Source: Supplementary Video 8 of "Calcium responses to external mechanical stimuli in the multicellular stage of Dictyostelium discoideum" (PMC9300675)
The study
The authors image cytosolic calcium in the social amoeba Dictyostelium, whose starved cells gather into mounds and then form multicellular bodies. They follow calcium through development and test how slugs respond to mechanical stimuli.

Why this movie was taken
It belongs to the basic description of calcium during normal development, with no applied stimulus, and covers the late mound to finger stages (a finger is a vertical cylinder that later falls over and migrates as a slug). Cells express the calcium sensor GCaMP6s (green, brighter when calcium rises); the strain is presumably wild-type AX2, though not stated for this movie. GCaMP6s is single-wavelength, so brightness can also vary with tissue thickness. Single panel, epifluorescence, cells on agar, 6.5 to 9 h after starvation, one frame every 20 s, 451 frames (150 min). The printed clock seems to be min:s and to restart each hour, so the last frame's 30:00 would be 2 h 30 min. Scale bar 500 µm.

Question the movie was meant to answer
What are the spatial and temporal patterns of the calcium signal as the multicellular body forms, and do they change?

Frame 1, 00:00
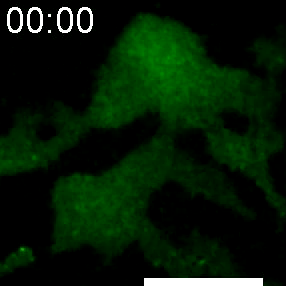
Starved Dictyostelium amoebae have stopped feeding as single cells and are gathering into one multicellular body. In earlier work, cells relay pulses of extracellular cAMP: each cell senses cAMP through surface receptors, makes and secretes more, and crawls toward the source, joining others head to tail in streams. The same stimulus triggers a brief rise in cytosolic calcium, by entry from outside and by release from stores. Both are much weaker in cells without the IplA protein, though not abolished (PMC555532). GCaMP6s can therefore report when a group of cells is signalling. Later, prestalk cells normally sort to a tip, which organises the mound and draws it up into a finger. The movie asks whether calcium here rises in travelling waves, in scattered single cells or hardly at all, and whether that pattern changes as the body forms.

At the start the cells are still consolidating: two broad masses, several hundred micrometres across, remain joined by a bridge and by tapering streams with cell-free gaps between them. No tip or finger is evident. GCaMP6s is dim and fairly even, with no sharp wave band, and a few brighter specks in the outlying groups may be single cells with high calcium. The upper mass is brightest, but probably it is simply thicker; one frame cannot separate that from raised calcium.

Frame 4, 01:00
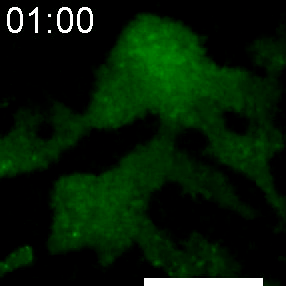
Over this minute the aggregate shows no coordinated calcium rise. GCaMP6s stays low and nearly even, and no band crosses the masses or streams. In earlier work, cAMP waves at these stages recur every few minutes, so the cells may simply be between pulses; one quiet minute cannot rule out waves.

What does change is local. The bright spot at the end of the small outlying group fades within about 40 s, while others brighten in the lower mass and the left-hand arm by 01:00. Each spans only one or a few cells, and their neighbours do not visibly follow, so these are probably brief, unsynchronised calcium rises, although cells moving in depth could also make a spot come and go. The upper mass keeps its steady glow, which favours thickness over a passing calcium pulse. Outlines barely shift, as expected of amoebae that crawl roughly 10 µm per minute.

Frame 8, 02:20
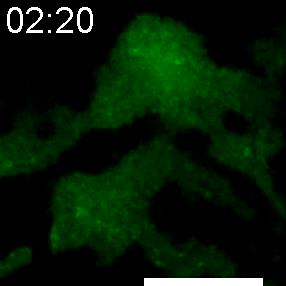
Individual cells keep raising calcium on their own, and the aggregate as a whole still produces no wave. A spot near the left flank of the upper mass is bright at 01:20, weaker at 01:40 and gone by 02:00. Another, deeper in that mass, peaks at 01:40, is lost 20 s later and is back at the same place by 02:20, so the same cell or small cluster may be firing repeatedly. By 02:20 new spots have also appeared in the upper mass, the lower mass and the right-hand stream. Thick masses and thin streams both flash, so the activity does not look confined to one region.

Several spots cluster near the lower-left corner of the lower mass around 01:40, but no front spreads from them. Spots lasting 20–40 s fit short calcium transients, probably entry or store release that stays within a cell or a few neighbours, though movement through depth remains possible. At 2 min 20 s, the record is still shorter than some cAMP pulse intervals, so the cells could yet fire together. The masses hold their shape, with no tip forming.

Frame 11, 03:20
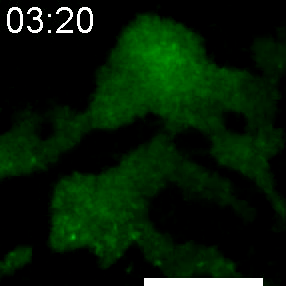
Calcium activity is becoming more clustered: cells along the lower margin of the lower mass raise calcium within about 40 s of one another, the first hint of local coordination. The older spot inside that mass strengthens at 02:40, holds at 03:00 and has faded by 03:20. A brighter one appears near the lower-left corner at 03:00, and others light up along the margin. By 03:20 GCaMP6s is patchily brighter along this edge as far as the junction with the lower stream. Meanwhile, the spot in the right-hand stream is lost, and the core of the upper mass has just begun to brighten slightly on its right side.

A faint speck also appears in the gap just below the mass, probably a stray cell whose calcium has risen, since tissue thickness would not explain it. The margin cells may be answering a shared cAMP pulse, with some firing more strongly than others, or several independent transients may simply have coincided. No continuous front has formed, so the next minute should help decide. The masses keep their shape.

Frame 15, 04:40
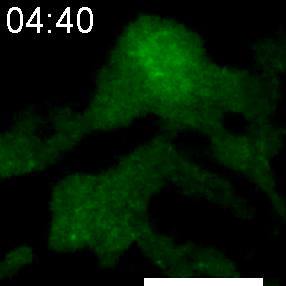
The cells of the upper mass are now firing one after another as an expanding ring, the first clear travelling calcium wave. GCaMP6s rises in a small patch on the core's right side at 03:40. Over the next minute the bright cells move outward from it, and by 04:40 they form an irregular ring: its left limb is rising while the right side where it began is already dimming. The outline barely moves and thickness can hardly change that fast, so calcium has risen on top of the steady glow that I put down to depth. The front advances roughly 50 µm per minute, several times faster than amoebae crawl, so the signal passes from cell to cell. cAMP relay is the likely carrier, and the dim centre is probably refractory.

The lower mass behaves more loosely. Its activity moves inward from the margin as a speckled zone, with a thin, broken line of brighter cells at 04:00, then subsides to a more even level by 04:40. That favours a shared local pulse over coincidence, though the two masses may be firing independently.

One spot near the lower-left corner stays bright from 03:00 onward, so not every spot is a 20–40 s transient; it may be a cell with sustained high calcium or more sensor.

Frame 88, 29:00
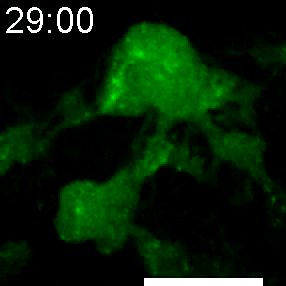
The cells have become recurrent signallers: since the first ring, new calcium waves have started in the core or crown of the upper mass roughly every 4–7 min, often as complete expanding rings. Near 09:20 two foci fire together and their rings merge; another ring spreads from the crown at 13:20–15:00. From about 16:00 the lower mass makes rings of its own, and waves from the upper mass also run down the bridge. Near 19:00 and 24:30 the two fronts meet where the bridge joins the lower mass and both vanish, as expected if the cells just behind each front are refractory.

In the latest cycle, a narrow band crosses that junction at 26:00 while a ring spreads out inside the lower mass and reaches its margins by 27:20–28:00. In the upper mass, cells at the crown fire at 26:20, activity runs down through the core to the lower notch by 27:20, and separate bands then sweep left and right, the left one reaching the flank by 29:00. Fronts advance roughly 70 µm per minute, too fast for crawling, so cAMP relay is the likely carrier, though cAMP is not imaged here.

Meanwhile, both masses have compacted and smoothed their edges, and several outer streams have thinned and broken up, probably as cells crawl inward. The upper mass's higher overall glow may reflect thickening. No finger is evident.

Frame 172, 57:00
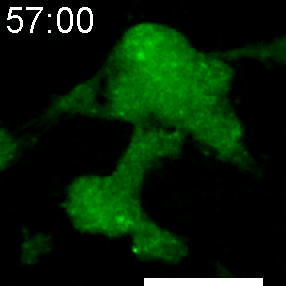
Calcium waves still cross both masses in a cycle of roughly 4–5 min, but they are changing form. Until about 45:00 the fronts are narrow rings and bands moving at about 80 µm per minute; the ring spreading through the upper mass at 38:40–39:20 is especially strong. From about 48:00 the upper mass fires in broad patches that cover about 150 µm per minute, still consistent with cAMP relay, perhaps because denser contacts or more overlapping cell layers make the response less discrete. Waves now also pass down the bridge and on across the lower mass from right to left, so through much of this interval the upper mass probably paces the lower.

In the latest cycle, the right-hand lobe fires at 52:20–53:20, but this is the tail of a wave that left the crown near 49:00. The next one starts at the crown by 53:00, fills the core by 53:40 and reaches the lower edge by 54:40. Both masses are quiet by 55:20, probably refractory, before the crown fires again at 57:00.

Meanwhile, the cells have consolidated. The right-hand streams have merged into lobes of the upper mass, the lower stream has compacted, stray cells have largely cleared and the bridge has thickened. No finger is evident.

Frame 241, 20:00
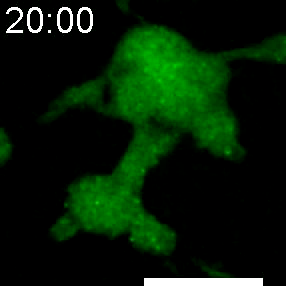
The cells now fire in tighter synchrony. After more than two quiet minutes (15:20 to 17:40, second hour), GCaMP6s rises in the upper mass's crown and core by 18:00–18:20, in its lower half by 18:40 and in the lower-right lobe by 19:20, and is nearly back to baseline by 20:00. The response covers roughly 280 µm per minute, nearly twice the speed an hour into the record, so stronger cell coupling or more uniformly excitable cells are plausible. The crown still leads each wave and the right lobe still fires last, so the initiating site has not moved. Waves repeat about every 5 min.

The lower mass starts at 18:00, together with the crown, and one cycle earlier it fired about 20 s before it. The bridge fires only at 19:20–20:00, as a band moving away from the upper mass, and the lower mass, which has just fired, does not respond again as it arrives. So the bridge conducts, but it is not what triggers the lower mass in these cycles; the two masses probably have separate but loosely entrained initiating sites.

Meanwhile the cells have consolidated further: the left arm has separated from its outer neighbour, the right lobe has drawn in its tail, and a small group, probably the earlier outlier, has joined the lower mass. No finger is evident.

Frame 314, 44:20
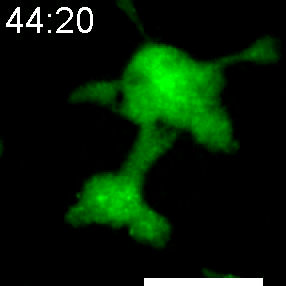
The cells are piling into a more compact mound, and their coordinated calcium pulses are fading. Strong waves still run from the crown through the core to the right lobe near 23:00 and 28:00, reaching the bridge last. After that each is weaker: pulses recur every 4–5 min near 32:00, 36:00 and 40:00, but by 36:00 the rise in the core is only about a fifth of that at 23:00. The resting glow climbs over the same period. Packing would brighten pulse and background alike, so the pulses themselves have probably weakened, or fewer cells join each one.

The order persists even in faint cycles. GCaMP6s is raised in the core at 40:20 and the cells of the lower-right lobe flash by 41:20. The signal then eases before the core and the lower mass brighten together from 44:20. The bridge is now almost silent. Isolated flashes are sparser too, so they are not replacing the waves.

Meanwhile, the upper mass's crown has drawn in by about 80 µm and the left arm's free end by roughly 160 µm over 24 minutes, both within crawling speed. The right-hand outlying group trails behind a thinning stream. The core stays brightest even between pulses, which favours thicker tissue, though a sustained rise in calcium there remains possible. No tip or finger is evident.

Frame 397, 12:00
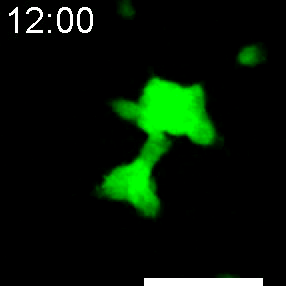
The cells have drawn into a much tighter, probably taller mound, and coordinated calcium pulses have died away. Weak ones pass through the core to the right lobe near 45:00 and 49:00. In the last one I can find, the body brightens slightly at 52:20–52:40 and the right lobe then flashes strongly at 53:00–53:20. After that, flashes stay within single clumps: the right-hand outlying group at 57:20 and again at 02:00, the left arm at 03:20, and the small detached group beyond the crown at 10:20–10:40. One or a few cells on the right flank flash at 08:40 and fade by 09:40. Cells can therefore still raise calcium, but no longer pass it through the body.

From 07:20 to 12:00, about one former cycle, no wave crosses the arm, bridge or right lobe, which are not saturated; the core is too bright to reveal modest pulses.

Over about 28 minutes the upper mass has narrowed from roughly 430 to 270 µm, the bridge has shortened and the lower mass has pulled up toward it, all within crawling speed. Packing similar numbers of cells into about half the area would itself roughly double GCaMP6s brightness, so this does not show higher resting calcium. The right-hand outlying group loses its stream soon after 04:00 and rounds up alone. A tip rising toward the camera could be hidden; no finger is evident.

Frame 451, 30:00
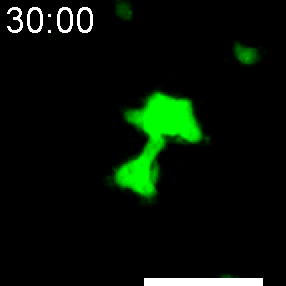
The cells end the movie still compacting, with no travelling calcium wave evident. Over 18 minutes the upper mass narrows from about 270 to 215 µm, and its crown and the lower mass's far tip draw inward by about 60 and 90 µm, within crawling speed. The masses remain unfused, joined by a thinner, brighter bridge.

Over the whole interval, several former cycles long, no pulse crosses the arm, bridge or lower mass, where signal is not fully saturated. This longer quiet window strengthens the case that waves have stopped outside the core; modest pulses inside could still be hidden. The small detached group beyond the crown flashes once more at 19:40–20:00, so local calcium rises remain possible. In earlier work, cAMP oscillations weakened and vanished as mounds elongated into slugs (PMC6345914), though another group still detected cAMP waves in slugs (PMC6478855). Relay may be shutting down here, or calcium may have stopped following it; this movie cannot tell which.

The detached groups do not share the main body's strong brightening, which favours packing over a general calcium rise. Across the record, calcium goes from scattered flashes to recurrent waves, then to fading pulses and isolated flashes. No finger is evident, though one pointing at the camera could be missed.

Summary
Starved Dictyostelium amoebae signal to one another while crawling into a shared mass. Known cAMP relay probably drives these calcium waves, though cAMP was not imaged. For about 3 min only single cells or small clusters flash. The first travelling wave is a ring spreading from the upper core at 03:40–06:00, and others follow every 4–7 min, settling to about 4–5 min. Lower-mass rings and bridge waves appear from about 16 min. Fronts are narrow and slow at first (about 50–85 µm/min until about 43 min), then broader (about 150 µm/min near 50–60 min), then nearly synchronous (about 280–300 µm/min at 1 h 13–28 min). From 1 h 23 min each pulse is weaker. The last faint body-wide pulse is at about 1 h 53 min; later flashes stay within single cells or clumps. Compaction accelerates meanwhile, leaving two dense masses joined by a short bridge at 2 h 30 min.

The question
Mostly answered. The pattern changes from scattered flashes to recurrent propagating waves, which speed up, then fade and disappear. The fading is not just masking: core pulses shrink about fivefold between 1 h 23 and 1 h 36 min, before the core saturates, while its resting glow rises. A companion recording of the same aggregate, whose core is not saturated, also loses core pulses by about 8 h 15 min of starvation (1 h 45 min here), although I sampled it only every 2 min. Its transmitted-light view shows a finger from this aggregate only at about 9 h 40–50 min, so waves disappear before the finger, not with it. Rising overall brightness cannot be read as higher resting calcium, because the tissue packs together and thickens. This movie ends before the finger stage.

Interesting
First, the two masses change how they are coupled. Early on, their fronts collide at the bridge and vanish; from about 28 to 48 min bridge waves sweep on into the lower mass; after about 1 h 13 min the lower mass fires with or even before the upper, and the bridge wave arrives too late to trigger it. Two pacemakers with similar periods would explain this. Fairly high confidence in the order; cut the bridge and compare timing.

Second, waves speed up several-fold as cells consolidate. Denser contacts, stronger relay or near-simultaneous firing could explain this. The trend is clear, but 20 s sampling limits the fastest values; image faster with a cAMP sensor, and vary cell density or phosphodiesterase activity.

Third, clumps still flash on their own after the waves stop (1 h 57 min to 2 h 20 min). The calcium machinery therefore survives in at least some cells, and pacemaking or cell-to-cell coupling may be what is lost. In earlier work cAMP oscillations faded later, during slug formation (PMC6345914), or persisted in slugs (PMC6478855), so calcium might uncouple from cAMP first. Image both sensors together, with a ratiometric calcium probe and a side view, and test whether imposed cAMP pulses restore the waves.

